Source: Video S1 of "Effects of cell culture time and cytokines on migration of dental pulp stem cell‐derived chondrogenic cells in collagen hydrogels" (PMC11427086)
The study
The authors differentiate human dental pulp stem cells into chondrogenic cells in pellets, dissociate them, and track their movement in collagen hydrogels and on culture dishes, testing substrate, culture time and cytokines.

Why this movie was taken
It is a representative example from the comparison of soft type II collagen gel with a stiff dish coated with type II collagen. Cells were filmed after 1 day of culture, without cytokines. Single greyscale panel, no fluorescent marker; the blue dot and line are the tracked cell path added by the authors. Recordings were one image every 5 min for 3 h at 37°C, which fits the 36 frames here. No scale bar or clock in the frames.

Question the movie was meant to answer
Does the cell move, along what path, and how do its shape and processes relate to its movement?

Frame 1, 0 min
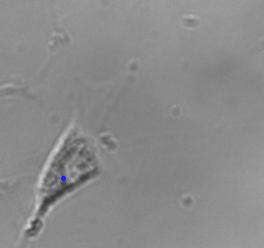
This is a single chondrogenic cell, derived from a dental pulp stem cell and already spread and front-to-back polarised. Its granular, organelle-rich body is broad at one end and narrows at the other into a tapering process with a thick knot, which continues as a thin strand. The smooth, slightly concave sides suggest a cortex under actomyosin tension between adhesion points, as is known from other mesenchymal cells. Beyond the broad end, two very faint processes, one tipped by a small knob, are joined by an even fainter concave edge. This is probably a thin lamella, almost invisible in transmitted light because it holds few organelles. A compact rounded body touches the flank near the base of the knobbed process; it could be part of the cell or debris.

In such cells, actin polymerisation pushes the front forward, integrins (including collagen-binding ones) anchor it, and myosin II contraction pulls the body along while rear adhesions release. Stiffness matters because a rigid dish resists that pull and favours spreading, whereas a soft gel yields. The even, fibre-free background and the flat cell match the companion film captioned as a coated dish, and not the mottled background of the gel films, so a dish is the likely substrate here.

The shape predicts movement toward the broad end, with the narrow process as a trailing tail. One frame cannot prove this: the authors' track is still a single point over the cell body, so no displacement has been recorded yet.

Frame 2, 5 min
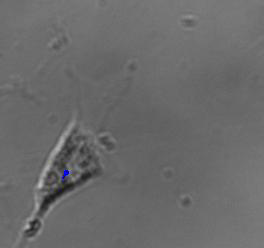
The cell has begun to shift toward its broad end, while its tail stays anchored. The authors' track now has a first short segment in that direction, about 6% of the granular body's length. Measured against the surrounding particles, which drift slightly together, the broad-end corners have edged outward but the knot on the narrow process has kept its place. The cell is therefore stretching a little rather than gliding as a unit, as expected if the front advances before rear adhesions release. This supports the predicted polarity, though one step is too little to establish a course.

The granules inside have rearranged, probably through motor-driven transport and cytoplasmic flow, so part of the tracked step could reflect internal movement. The faint processes and the concave edge between them persist, and a streak now shows more clearly ahead of the pointed corner, which fits a live, thin lamella. The lighting also dropped between these two frames, so the small change in its visibility should not be read as growth.

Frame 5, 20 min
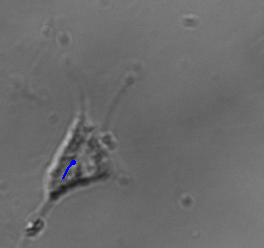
The chondrogenic cell is now migrating: its rear cytoplasm is moving forward while its tail stays attached. Over 15 min the back of the body has moved clearly away from the knot, which has barely moved, so the neck between them has lengthened and thinned. This is probably myosin II contraction squeezing and pulling the body forward while tail adhesions hold. The track extends toward the broad end but stalls completely between 10 and 15 min, even as the rear contour advances, so it follows only part of the deformation.

At the front, the concave edge of the thin lamella creeps forward between its two bordering processes. One process has become easier to see, and the small knob on it, still until 10 min, has then moved inward by more than a tenth of the body's length. A faint second spot now lies beyond it, so the process probably still reaches farther out; this fits rearward actin flow carrying attached material better than a shortening tip. The broad-end corners have spread outward, suggesting lateral pull between front adhesions.

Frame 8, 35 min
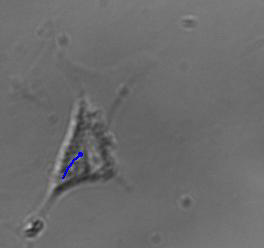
The chondrogenic cell is advancing by drawing its rear cytoplasm into a front that has already spread ahead. The tracked point stalls from 20 to 25 min, then moves on and bends toward the side bearing the beaded process. The tail knot stays put, so the neck stretches further. The bulging rear flank flattens and granular cytoplasm pushes farther into the leading corner, consistent with actomyosin contraction against persistent tail adhesions.

The process beyond the front now clearly continues past its knob, which keeps moving toward the body relative to the stationary particles. The knob is therefore a bead travelling inward, probably on rearward actin flow. The concave lamella edge moves forward and grows clearer, with the two processes as its borders.

The rounded body on the flank keeps its place on the substrate while the cell edge advances around it, and by 35 min it has merged into the outline. It could be a fixed particle that the cell spreads over, or a bleb being reabsorbed; uptake cannot be judged. A short, thin process also appears at the neighbouring corner.

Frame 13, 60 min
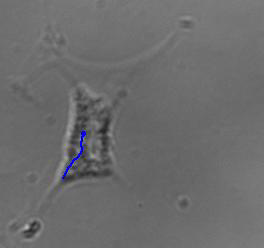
The chondrogenic cell is filling its thin lamella with cytoplasm while the lamella stretches toward new contact points. The middle of its concave edge now advances little, but it becomes sharp, and between 55 and 60 min one corner reaches a distant particle. In the same step the opposite leading corner sends a bent process sideways toward a patch of debris. In other adherent cells such arcs form where contractile actin pulls membrane inward between adhesions, so the particle may be serving as an anchor, though it could just lie beside the tip.

The tracked point pauses until 40 min, then moves steadily, turning away from the beaded process toward the opposite leading corner. Granules fill both leading corners and the body squares off, its former bulging flank now concave, probably because tension is shared among more anchors. The rear edge creeps forward and thins the neck, yet the tail knot holds.

The bead has stopped: from 40 min it keeps its place on the substrate while granular cytoplasm moves up to it. Its earlier inward travel is no longer visible, perhaps because it has become coupled to a held part of the lamella.

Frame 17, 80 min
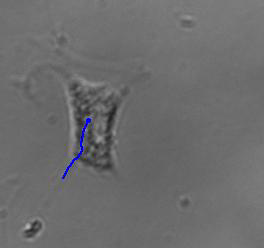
The chondrogenic cell now loses its hold at one leading corner and then at one rear corner. Between 65 and 70 min the lamella corner withdraws from the distant particle, leaving a fine strand that fades by 80 min. This looks like a retraction fibre, so any anchor there was temporary. The lamella shrinks to a shorter corner but still spans the front, and the opposite leading corner keeps its arched process out to the debris patch, so the front is not free.

The neck thins through 75 min, then by 80 min the rear corner has pulled up into the body, leaving at most a faint strand. This fast step after slow stretching fits rear adhesions failing under contractile load, probably helped by integrin release. The body outline shifts forward sharply in these 5 min, but the tracked point does not: it pauses from 65 to 70 min, takes its largest step of the interval by 75 min, before the corner lifts, and a smaller one during release. Release therefore mostly shortens and reshapes the rear, while the other rear corner still lags.

The knot stays behind, unchanged in shape, so I should no longer assume it is part of the tail; it may be attached debris or a shed fragment.

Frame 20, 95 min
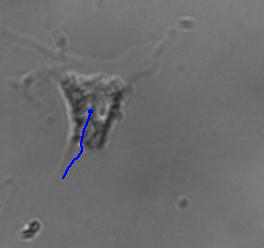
The chondrogenic cell finishes releasing one rear corner and extends its front again, starting a second protrusion phase. The lagging rear corner shifts a little by 85 min, then pulls up sharply by 90 min and more slowly afterwards, turning the squared body into a wedge. The outline moves forward most in the same 5 min. The tracked point also takes its longest step of this interval, though no longer than many earlier ones, and a clear oval zone, possibly the nucleus, moves forward too, so the body is translating as well as reshaping. The thick, slightly bumpy retracted flank probably reflects cortex and membrane going slack as adhesion tension is lost. A faint strand still trails from the other rear corner.

From 85 to 95 min the withdrawn lamella corner lengthens back to just short of the distant particle, most of it after 90 min. The opposite corner grows a long, thin process beside its older arched one. The lamella edge between the leading corners sharpens, consistent with actin-driven extension plus tension between new adhesions. This follows or accompanies rear release, which may free contractile load or membrane, but the order does not prove cause.

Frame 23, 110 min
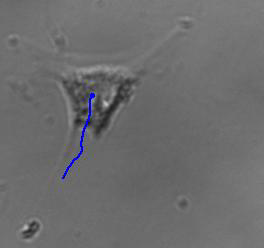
The chondrogenic cell is drawing its body steadily into a re-anchored front. By 100 min the lamella corner regains the distant particle and holds through 110 min. Its border straightens and the arc becomes shallower, as expected of a lamella under tension or filling outward between anchors. This second contact in the same place makes the particle, or the substrate beside it, a more plausible adhesion site.

Granular cytoplasm widens behind the front, while the putative nucleus moves forward with the tracked point, which advances at each step without the earlier pauses. The previously bumpy flank smooths into a taut line by 110 min, suggesting that slack cortex has been taken up. The released rear corner narrows, but the other keeps its faint strand, leaving a notch between them; probably contraction now works against this remaining tail.

A curved side process collapses by 100 min, so not every extension is stabilised. A round bead appears near the far end of the long opposite process at 105 min and shifts slightly inward; it could be carried material or a passing particle.

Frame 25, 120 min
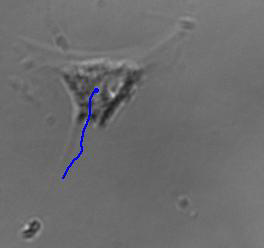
The chondrogenic cell keeps moving forward as its body catches up with a front that now barely advances. The lamella corner still holds at the distant particle and the arc stays nearly in place, while the granular cytoplasm moves up behind it and narrows the clear lamella. This fits contraction drawing the body toward held front adhesions, with little net extension.

The rear follows unevenly. The released corner shortens by roughly twice as much as the corner with the strand, so the notch between them becomes shallower. The flank above the strand changes from a smooth curve to a slight kink, probably because the strand still resists the pull. The tracked point advances at both steps and, with the putative nucleus, veers toward the particle-anchored corner, as expected if the load is carried mainly on that side, though force is not measured here.

The round bead by the opposite process moves off its line by 120 min while the process persists, so it was more likely a loose particle than carried material.

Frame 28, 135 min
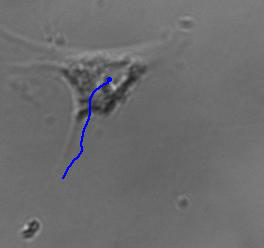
The chondrogenic cell shifts its front hold from the particle side to the opposite side, while its body advances only slightly. By 125 min the lamella corner has lost the distant particle again, ending in a small knob that fades as the edge pulls back, so this adhesion site is still temporary. Meanwhile the middle of the arc creeps forward and becomes shallower. The opposite corner extends its long process farther and develops a second one, probably by actin growth. A bead sits at the second process's end at 130 min, but may be only a passing particle.

At the rear, the released corner shortens quickly by 125 min, closing the notch, then nearly stops. The strand-bearing corner holds, and its flank becomes smoothly concave, consistent with sustained tension.

By 125 min the tracked point takes its largest step so far, diagonally toward the particle side, then a smaller, more sideways one, and by 135 min it turns toward the front. The first step is about four times the shift of the body outline and outpaces the putative nucleus, so much of it reflects reshaping or a shift of the marked point inside the cell. It is aimed at the particle just as contact there is lost and the rear corner on that side shortens. My suggestion that the particle-side anchor steers the body is therefore neither supported nor excluded.

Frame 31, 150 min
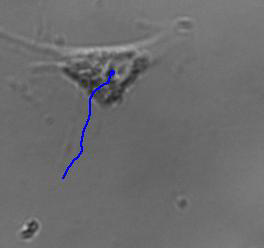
The chondrogenic cell gives up its last clear tail hold and draws in its rear. The strand-bearing corner narrows at 140 min, then pulls sharply into the body by 145 min, and its concave flank becomes nearly straight. The strand left behind fades and is hardly visible by 150 min, probably a retraction fibre left as adhesions failed under contractile load. The other rear corner is now the rearmost part and rounds up, as expected of a cortex no longer stretched by an anchor.

The tracked point continues toward the front and takes its largest step of the interval during the same 5 min, before slowing again, but that step is ordinary for this cell. The body outline shifts forward much more, from 140 to 150 min, so rear release shows mainly as a change of shape with only a modest advance of the marked point.

At the front, the particle-side corner extends back to or near the distant particle by 140 min and remains close, so the shift away from that side was brief. At 145 min a short, round-tipped protrusion appears beside it and has largely faded by 150 min, possibly a bleb or a probing process. The opposite long process persists, but the second one shortens. The arc scarcely advances as granular cytoplasm narrows the lamella behind it.

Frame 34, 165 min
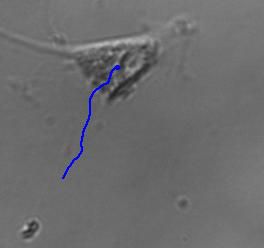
The chondrogenic cell is turning toward the particle side, strengthening that front while withdrawing the opposite side of its body. At 155 min its corner lies against the particle, and by 160–165 min a faint, uneven protrusion reaches over and slightly past it. As it does so, the particle's dark core shifts by roughly a third of its width while the other fixed particles do not, so the cell may be pushing it; the overlying protrusion could also distort its image. The cell is probably spreading on or around it; uptake cannot be judged.

The leading edge tilts as it advances mainly on this side. Meanwhile the opposite granular corner draws inward, its second process largely disappears by 165 min, and the lamella there narrows into one long process. This fits contraction drawing cytoplasm toward the newer hold.

The tracked point almost stops until 155 min, then bends toward the particle with the putative nucleus, giving renewed but indirect support for steering by that anchor. The rear tip hardly moves and its rounding was brief: it becomes pointed beside a straight, dark flank, perhaps a tensed or folded edge with some adhesion remaining.

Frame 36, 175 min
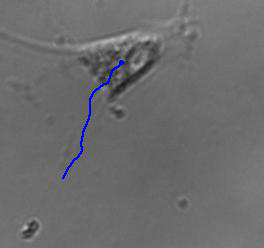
The chondrogenic cell keeps turning toward the particle side, pulling its body slowly after a front that is now branching. Around the particle, the faint protrusion splits by 175 min into fine arms, one ahead and one sideways, with small beads among them. This suggests the cell is probing for new contacts, probably by actin growth, though some beads may be loose particles. The leading edge tilts further, while the opposite granular corner draws inward and leaves its long process attached, so tension probably now runs between these two ends. The tracked point barely moves until 170 min, then takes a larger step in the same direction as the putative nucleus.

At the rear, a ragged patch beside the dark flank disappears by 175 min, and a round bead appears just behind the tip. The tip itself hardly moves, so the body did not simply advance past the bead. It may be a shed or stalked membrane fragment, or debris that had been stuck there. The flank is left smooth and straight, so the earlier roughness was probably this material rather than a folded edge.

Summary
This chondrogenic cell migrates in a mesenchymal manner: a thin lamella reaches ahead, holds by temporary contacts, and the granular body follows as rear attachments give way. Actin growth, integrin adhesion and myosin contraction probably drive this, as in other adherent cells, but none is labelled here. A faint concave lamella edge lies ahead of the body from the start. From 0 to 35 min the body moved toward its broad end, its tail stretched, and a bead travelled inward along a front process before stopping. By 60 min one lamella corner touched a distant particle, only to withdraw by 70 min, while the opposite corner held an arched process to a debris patch until about 95 min. One rear corner retracted by 80 min, the other by 90 min, leaving a faint strand as the front extended again. From 100 to 120 min the body filled a re-anchored front. The contact was lost by 125 min, and the last clear tail hold by 145 min. From 155 to 175 min the cell turned toward the particle, branched around it, and stayed stretched between that side and a long opposite process.

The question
The cell clearly moves. Its tracked point travels about 1.4 times the starting length of the granular body, along a gently winding path with little backtracking; net displacement is about 95% of path length. Advance is uneven, with pauses at 10–15, 20–25, 35–40, 65–70 and 150–155 min. The largest step, at 120–125 min, is far bigger than the shift of the body outline, so the point partly follows reshaping. Steps during the clearest rear retractions (by 80, 90 and 145 min) are ordinary, although the outline shifts sharply then: losing a rear corner changes shape more than it speeds the tracked point. The relation to shape is therefore only partly answered: processes define the front and the body fills in behind them, but 5 min sampling cannot establish cause. Without a scale bar I cannot give speed. The even background matches the companion dish film and not the mottled gel films, which supports a dish, but one cell cannot test stiffness.

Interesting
1. The lamella corner returns to one particle several times (60–65, 100–120, about 140, 155–175 min), and the particle seems to shift as the cell spreads over it at 160 min. It could be a preferred adhesion site or simply lie in the path. The contacts are fairly certain, preference is not. Labelled paxillin and beads with or without collagen, placed around cells, would test it.

2. Rear release by 90 min is followed by renewed protrusion, but the tracked point does not leap forward. In soft fibrous matrices, failure of rear adhesions can fling cells forward by matrix recoil, whereas cells in stiff matrices move continuously (PMC6414652). The steady steps here would suit a rigid dish, though other causes are possible. Faster imaging with traction force measurement, plus laser cutting of the tail on dish and gel, would show whether release drives advance or protrusion.

3. The tail knot stays behind after the neck vanishes, and a bead appears behind the rear tip by 175 min. Cells can leave vesicles on retraction fibres, but migrasomes are only about 0.5–3 µm across (PMC11473597), and the knot is roughly a quarter of the body's length, so it is probably debris or a larger fragment. The smaller bead is more open. Membrane dye before filming, then staining for tetraspanins and matrix proteins, would separate these.

